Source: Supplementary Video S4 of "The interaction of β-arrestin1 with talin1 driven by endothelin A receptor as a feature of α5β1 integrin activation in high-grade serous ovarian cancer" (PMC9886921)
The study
The authors use human serous ovarian cancer cells to study how endothelin-1 (ET-1), its receptor ETAR, the scaffold protein β-arrestin1 and integrin α5β1 relate to tumour cell adhesion, survival and invasion.

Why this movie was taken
It is one condition of a mesothelial clearance assay. A cancer cell spheroid is placed on a monolayer of human primary mesothelial cells grown on fibronectin and filmed live. Here ET-1 (100 nM) is given with ambrisentan (AMB, 1 µM), an ETAR antagonist; companion movies show control, ET-1 alone, AMB alone and other drugs. Single panel, fluorescence over transmitted light. The mesothelial cells were dye-labelled (red PKH26 or CellTracker Deep Red, depending on the set-up), so magenta is presumably that label; the cancer cells are not described as labelled. The caption does not say whether the spheroid is SKOV3, OVCA433 or patient-derived OV.GEM#20. The methods state 24 h at 30 min intervals, but the file has about 25 frames, so the frame spacing is uncertain. No clock or scale bar.

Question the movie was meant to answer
With ET-1 and AMB present, does the mesothelial layer under and around the spheroid change over time, and how much?

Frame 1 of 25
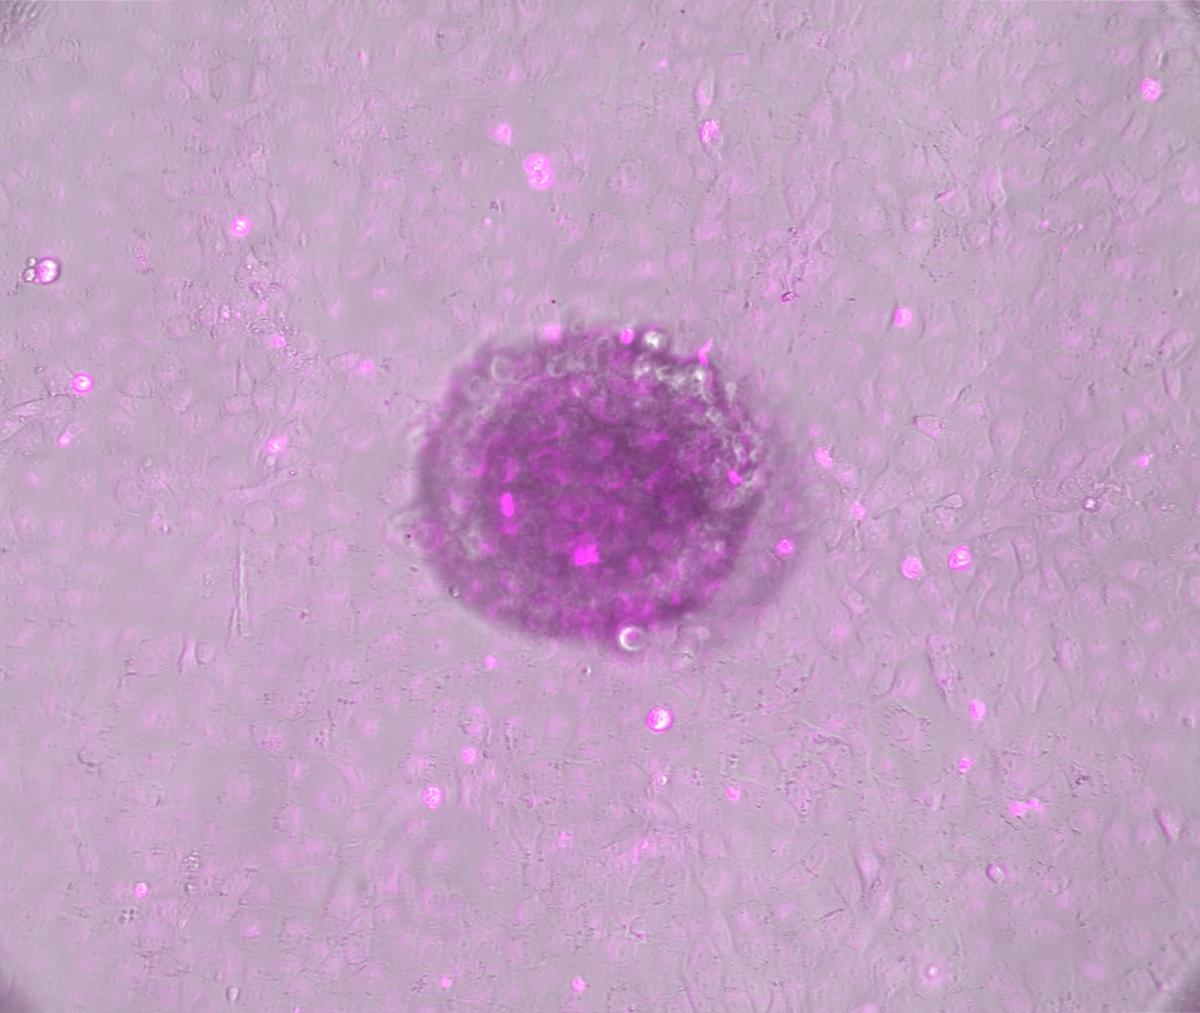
A compact spheroid of ovarian cancer cells is resting on a mesothelial sheet, modelling the step at which floating tumour clusters attach to the peritoneal lining. In other work, such clusters use integrins, including α5β1, to grip fibronectin and pull with actomyosin, driving mesothelial cells aside until a hole opens. Here ET-1 should push cancer cells toward adhesion and invasion through ETAR and β-arrestin1, while ambrisentan occupies ETAR. The test is whether the sheet still gives way when the ligand is present but this receptor is blocked.

At the start the sheet looks continuous, both around the spheroid and beneath it. Mesothelial cells appear as small, evenly spaced rings of dye around a dark centre, probably the nucleus, and the same rings run on under the tumour with only narrow spaces between them. The spheroid is thick and absorbs transmitted light, but the sheet's label still shows through its footprint, so that is where a clearance hole should be sought.

The tumour mass is rounded, with loosely held round cells at its edge and no spreading front, so it has probably only recently settled. The scattered bright, round cells are probably poorly attached or dying mesothelial cells, or cells that took up more dye. Two very bright bodies within the footprint are probably similar cells in or on the sheet.

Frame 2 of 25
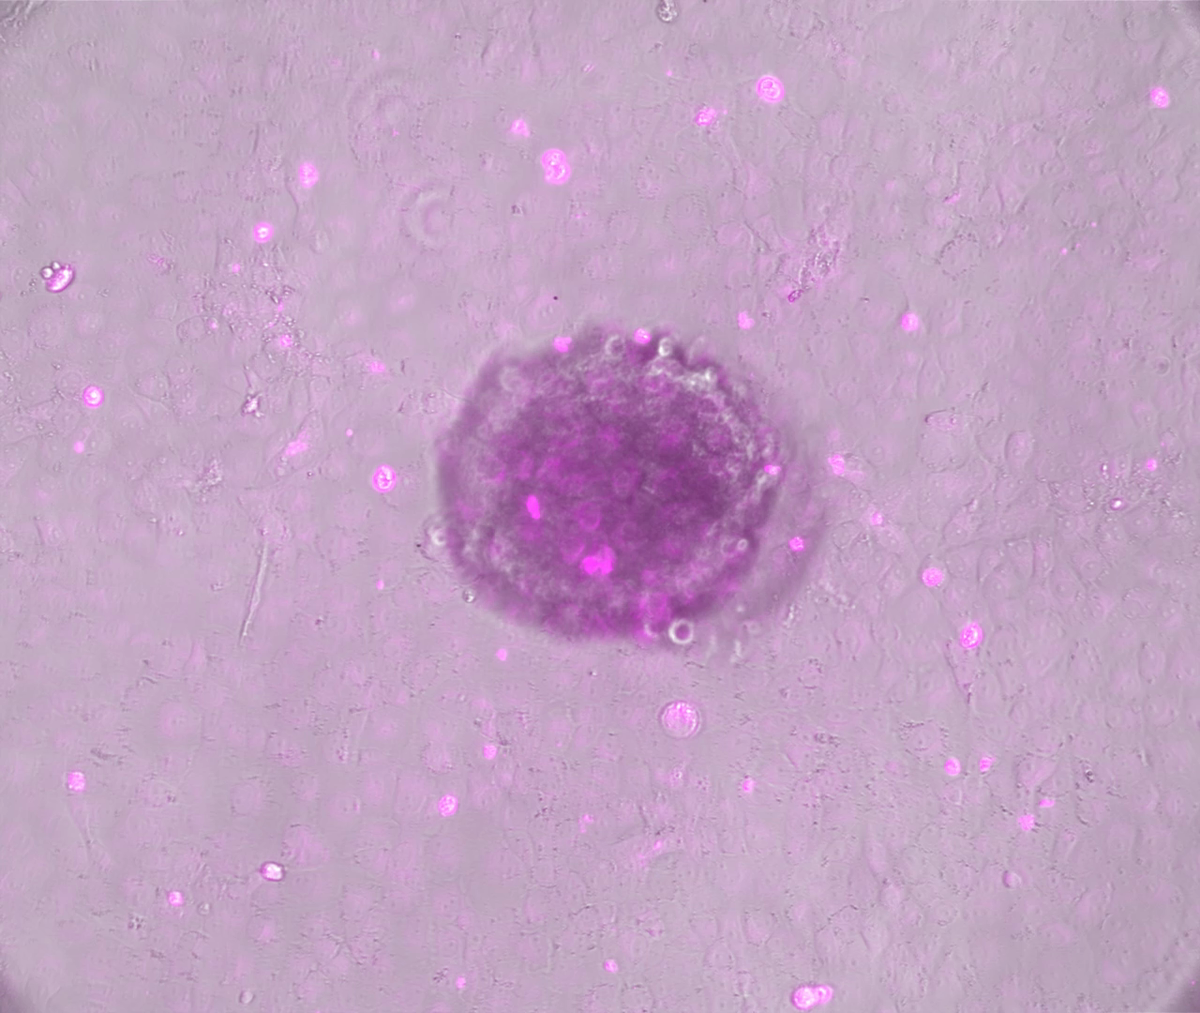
The spheroid has not begun to clear the mesothelium: flattened cells still reach its margin, and no gap has opened. Its dark body keeps almost the same width and remains thick, with no visible fan of cancer cells spreading outward. Most of its apparent displacement is field drift, since distant mesothelial cells shift the same way. Loose round cells along the rim have moved slightly more than that drift, so they are probably still weakly attached.

The mesothelial cells change more than the spheroid does. Several strongly labelled round cells now appear, one just beside the spheroid and others far away, while a round cell below it has become wider and paler, probably swelling or shifting focus. Because these changes are scattered, they point to turnover, division rounding or settling of floating cells rather than displacement by the tumour.

This early stability fits ETAR blockade, but one interval cannot separate it from the normal lag before spheroids grip and pull.

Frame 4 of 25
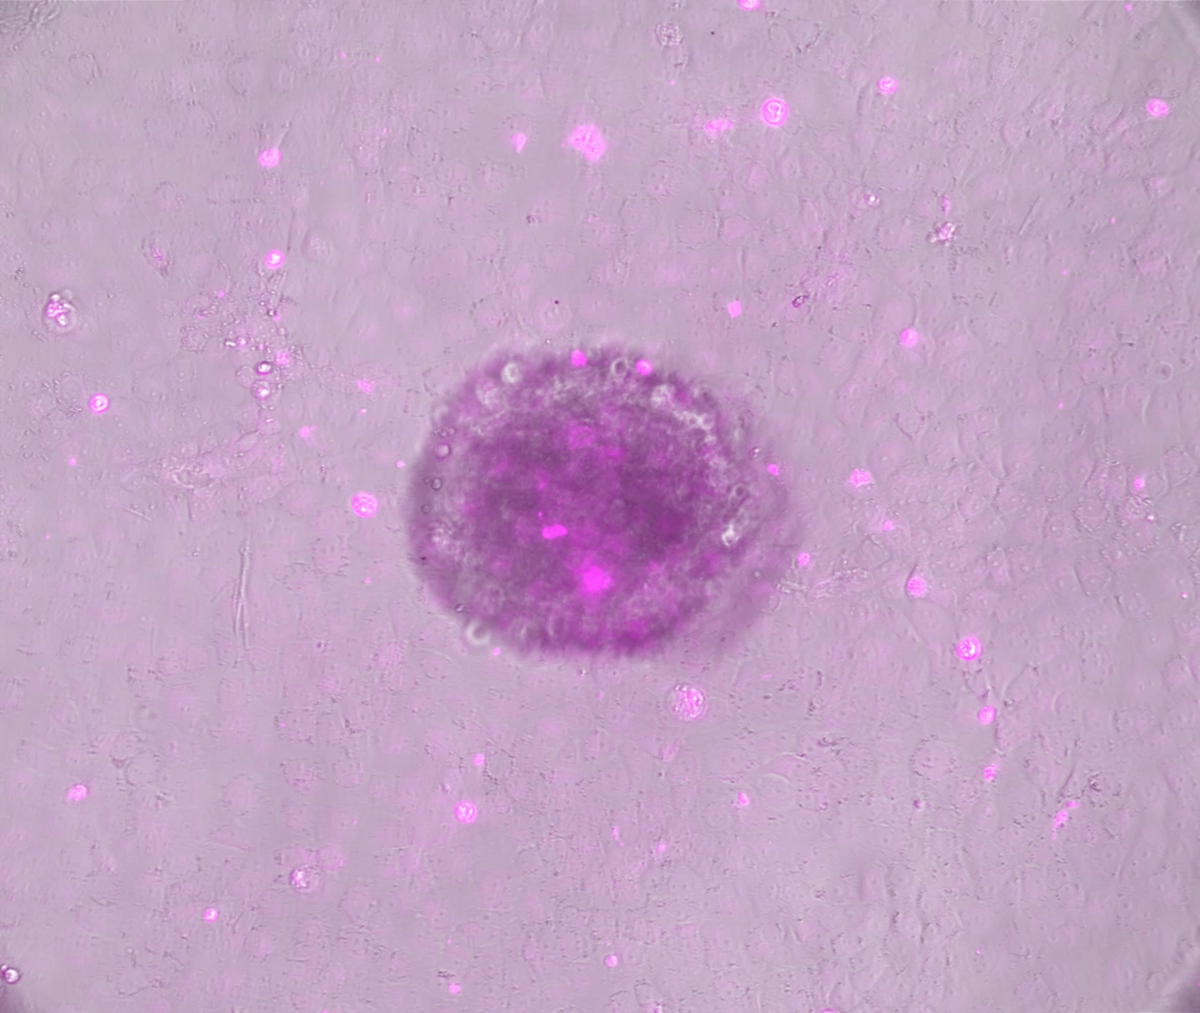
The spheroid is not yet anchored: it shifts and turns over the mesothelium while the cells beneath stay put. After allowing for field drift, its body moves by about 6% and then 3% of its width, and its rim turns by roughly 12° over both steps. The labelled cells under it neither turn nor shift in step with it; they keep pace with the distant sheet. That independence means little of the tumour's movement is reaching the mesothelium, as expected before integrin contacts carry load.

It also places the label: the brightest patch stays with the sheet, so it is probably a mesothelial cell beneath the spheroid, and another compact labelled cell there turns on its own. Around these two, neighbouring labelled cells begin to crowd together and their separate rings blur, perhaps the first local contraction or piling-up of the sheet.

Flattened cells still reach the margin, and no opening larger than the ordinary spaces between cells is seen beneath the tumour. The large round cell nearby is more granular and closer to the rim, perhaps degenerating, while a distant labelled cell broadens as if flattening. Weak anchorage fits ETAR blockade, but also ordinary early settling.

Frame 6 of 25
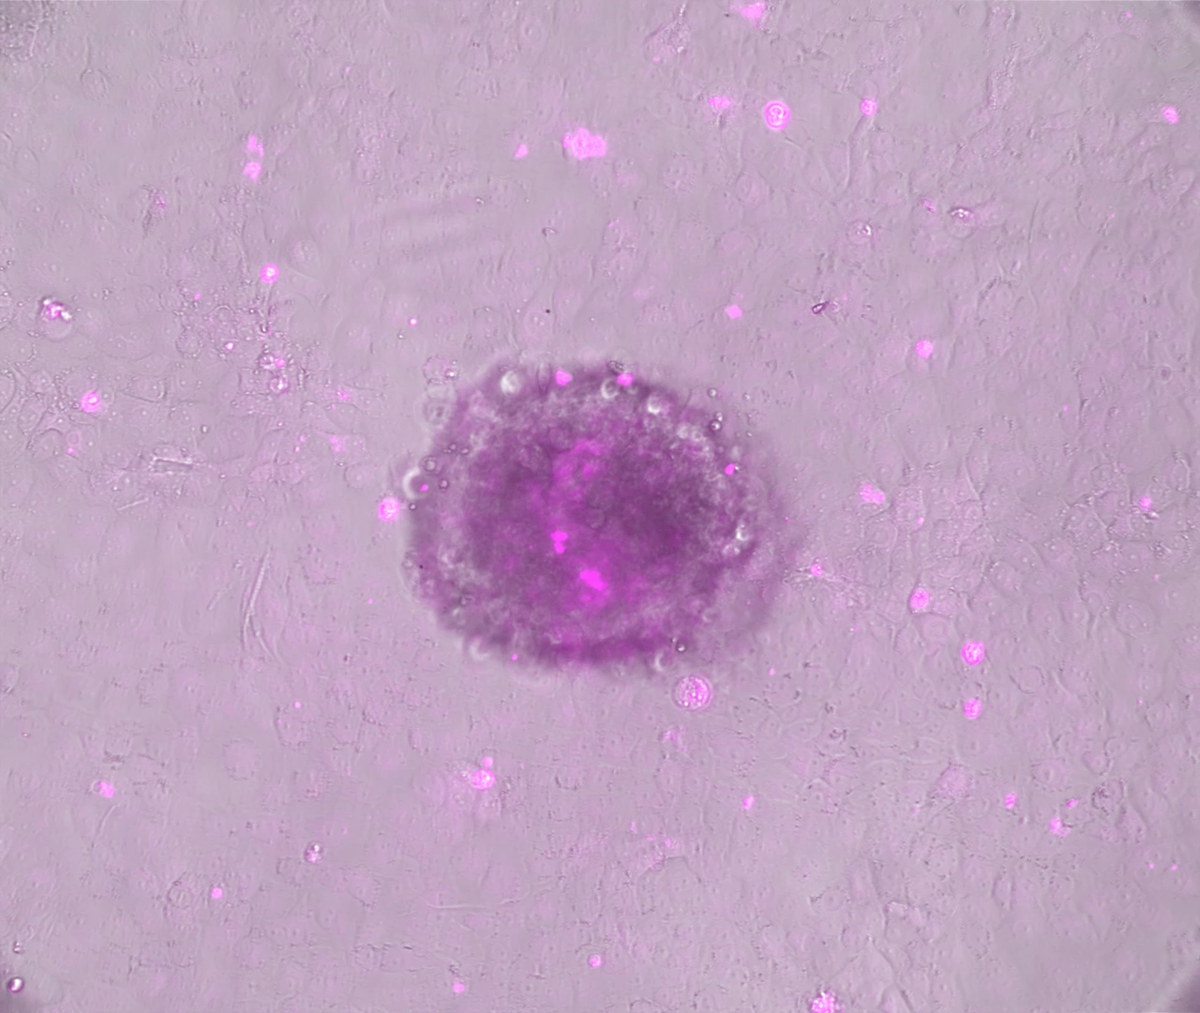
The mesothelium beneath the spheroid is being gathered into a ridge, and a small label-poor patch has appeared beside it. Labelled cells that were evenly spaced now form a bright, elongated band under the middle of the tumour, probably mesothelial cells contracting or being pulled together. Next to the band, a patch without cell rings grows from about 2% to 3.5% of the spheroid's footprint. It could be an early clearance gap, or a region where cells have thinned and hold little dye in focus.

Outside the footprint, the sheet still meets the spheroid without a torn edge, and labelled neighbours are not being driven outward. Two on opposite flanks move inward over both steps, one reaching the rim; the large granular cell also edges closer, though two on the far flank move slightly away. This mixed traffic probably reflects loose or migrating mesothelial cells.

The spheroid drifts by only about 3% of its width and stays thick, but its rim turns a few degrees one way and then back. Unlabelled round bodies protrude from it, which could be cancer cells loosening or blebbing. Far away, one labelled cell elongates and becomes two bodies, perhaps by division, fragmentation or two overlapping cells separating.

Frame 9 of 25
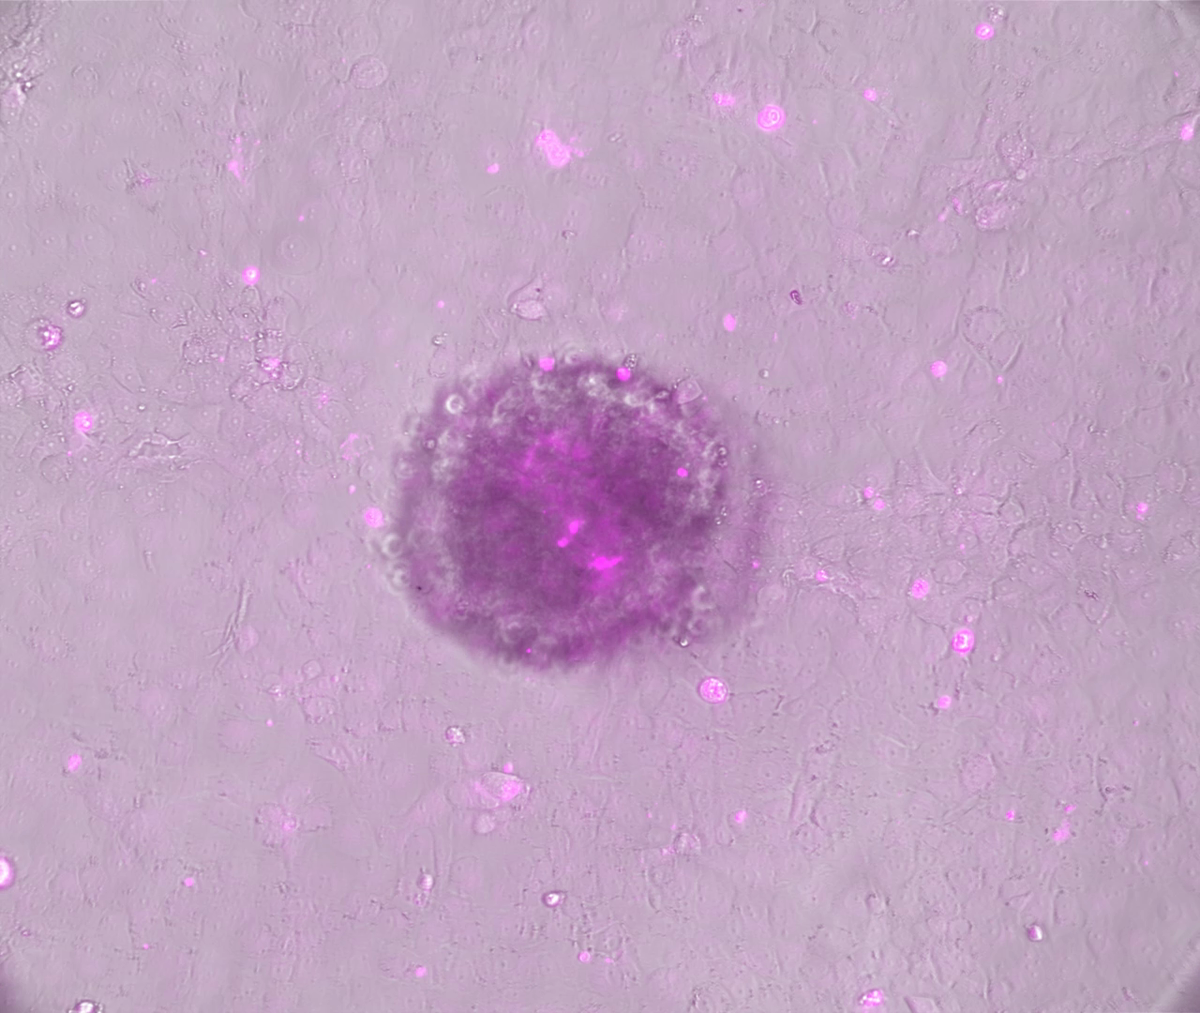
The spheroid now appears to grip the mesothelium, because the cells beneath it turn and travel with it. Its body turns by about 20° in the first two steps, and the labelled sheet under it turns the same way by about 14°; both then shift together while distant cells barely move. The bright ridge of gathered mesothelial cells swings round with this turn. Contacts strong enough to twist the sheet, probably integrin-based, have therefore formed despite ambrisentan.

The label-poor patch beside the ridge reaches nearly 4% of the footprint, then breaks up and shrinks to about 2% by the latest frame, with faint cells again visible there. The sheet has probably closed over it, or it was only thinned, so this opening is not yet lasting clearance.

Around the tumour, a faint flattened cell becomes sharply outlined and sheds or uncovers a pale round body, while another becomes distinct close to the rim. Blebbing, partial detachment or migration could explain this, helped by a small focus change; similar outlines far away argue against a purely tumour-driven response. The granular cell moves away from the rim and shrinks, reversing its earlier approach. The distant pair now looks like one elongated body, making division less likely.

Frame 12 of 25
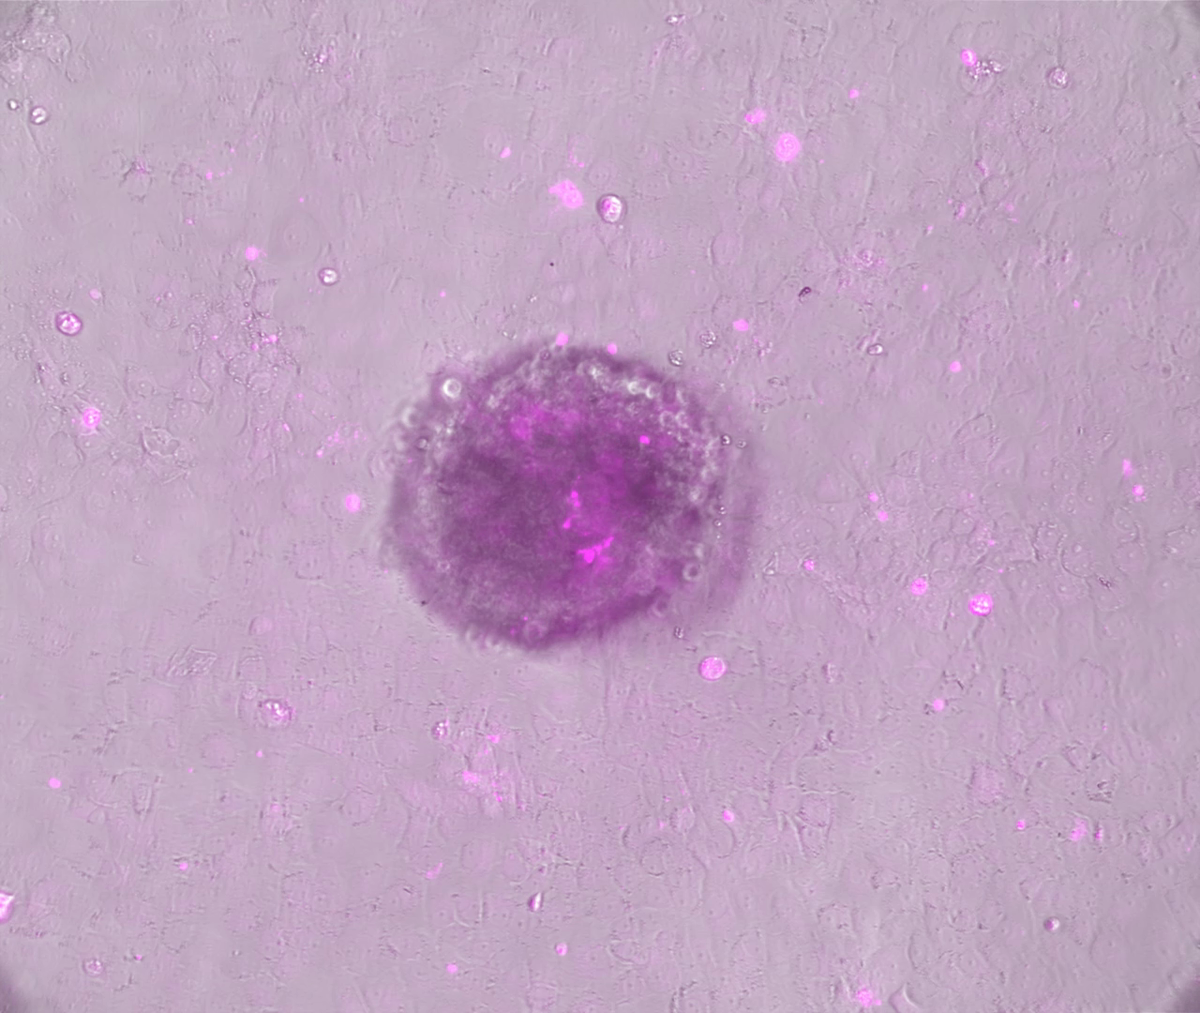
The mesothelium beneath the spheroid keeps reorganising, and its gathered ridge splits into two clusters. One bright band of crowded cells now lies near one edge of the core and another near the centre, and a spot about one cell wide without label appears inside the first. Between the clusters and the leading flank, cells look sparser and fainter but their outlines remain, so the sheet there is probably thinned rather than open. When the spheroid shifts, the labelled cells beneath shift with it, so the grip persists.

The spheroid itself has begun to compact: its footprint is about 6% smaller than at the start, with no spreading front. Inward pulling by its own actomyosin could do this and would also draw the attached sheet together.

Outside, the outlined cell above the tumour becomes branched, extends toward the rim, then is no longer distinct, and the one below becomes a diffuse, granular patch; both have probably re-spread or moved. The two-lobed labelled body beneath the tumour stretches as its lobes separate and its bright neighbour becomes more branched, from shape change or from fragmentation. A refractile round cell newly visible above the spheroid may be rounding for division or drifting in. At mid-movie, no clear lasting hole is present.

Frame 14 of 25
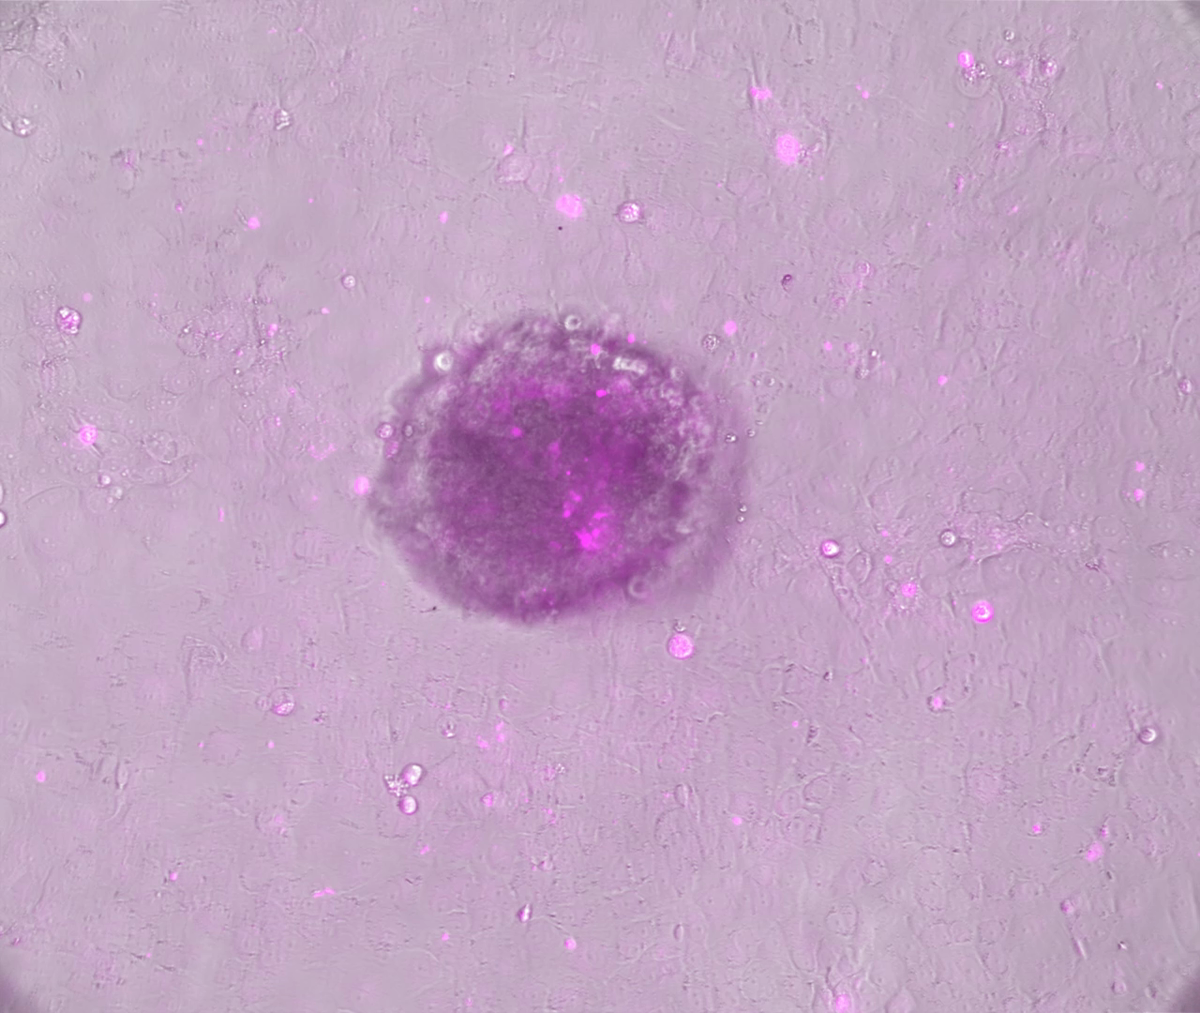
A small hole is beginning to open in the mesothelium beneath the spheroid. The label-free spot inside one cluster of crowded cells now covers about 1% of the footprint, roughly one to two cells wide, with a bright rim of label around it. That pattern, an empty centre edged by gathered cells, is what early clearance looks like when the sheet is pulled apart. The neighbouring strip stays thinly labelled but still shows cells.

The spheroid moves by about 7% of its width while distant mesothelial cells barely shift, and the labelled sheet beneath it moves most of that distance too. The tumour is therefore dragging the sheet rather than simply sliding over it, which is why the brightest labelled bodies appear carried. It continues to compact, its footprint now about 9% smaller than at the start.

Outside the footprint no torn edge shows in the strip just vacated, though fine detail there is soft. Labelled cells at the leading rim become overlapped, and the round granular cell on the trailing side follows. Away from the tumour a round cell appears, then two lie side by side, from division or floating cells meeting. The refractile cell above the spheroid becomes smaller and granular. ETAR blockade has so far delayed or limited clearance at most, not abolished it.

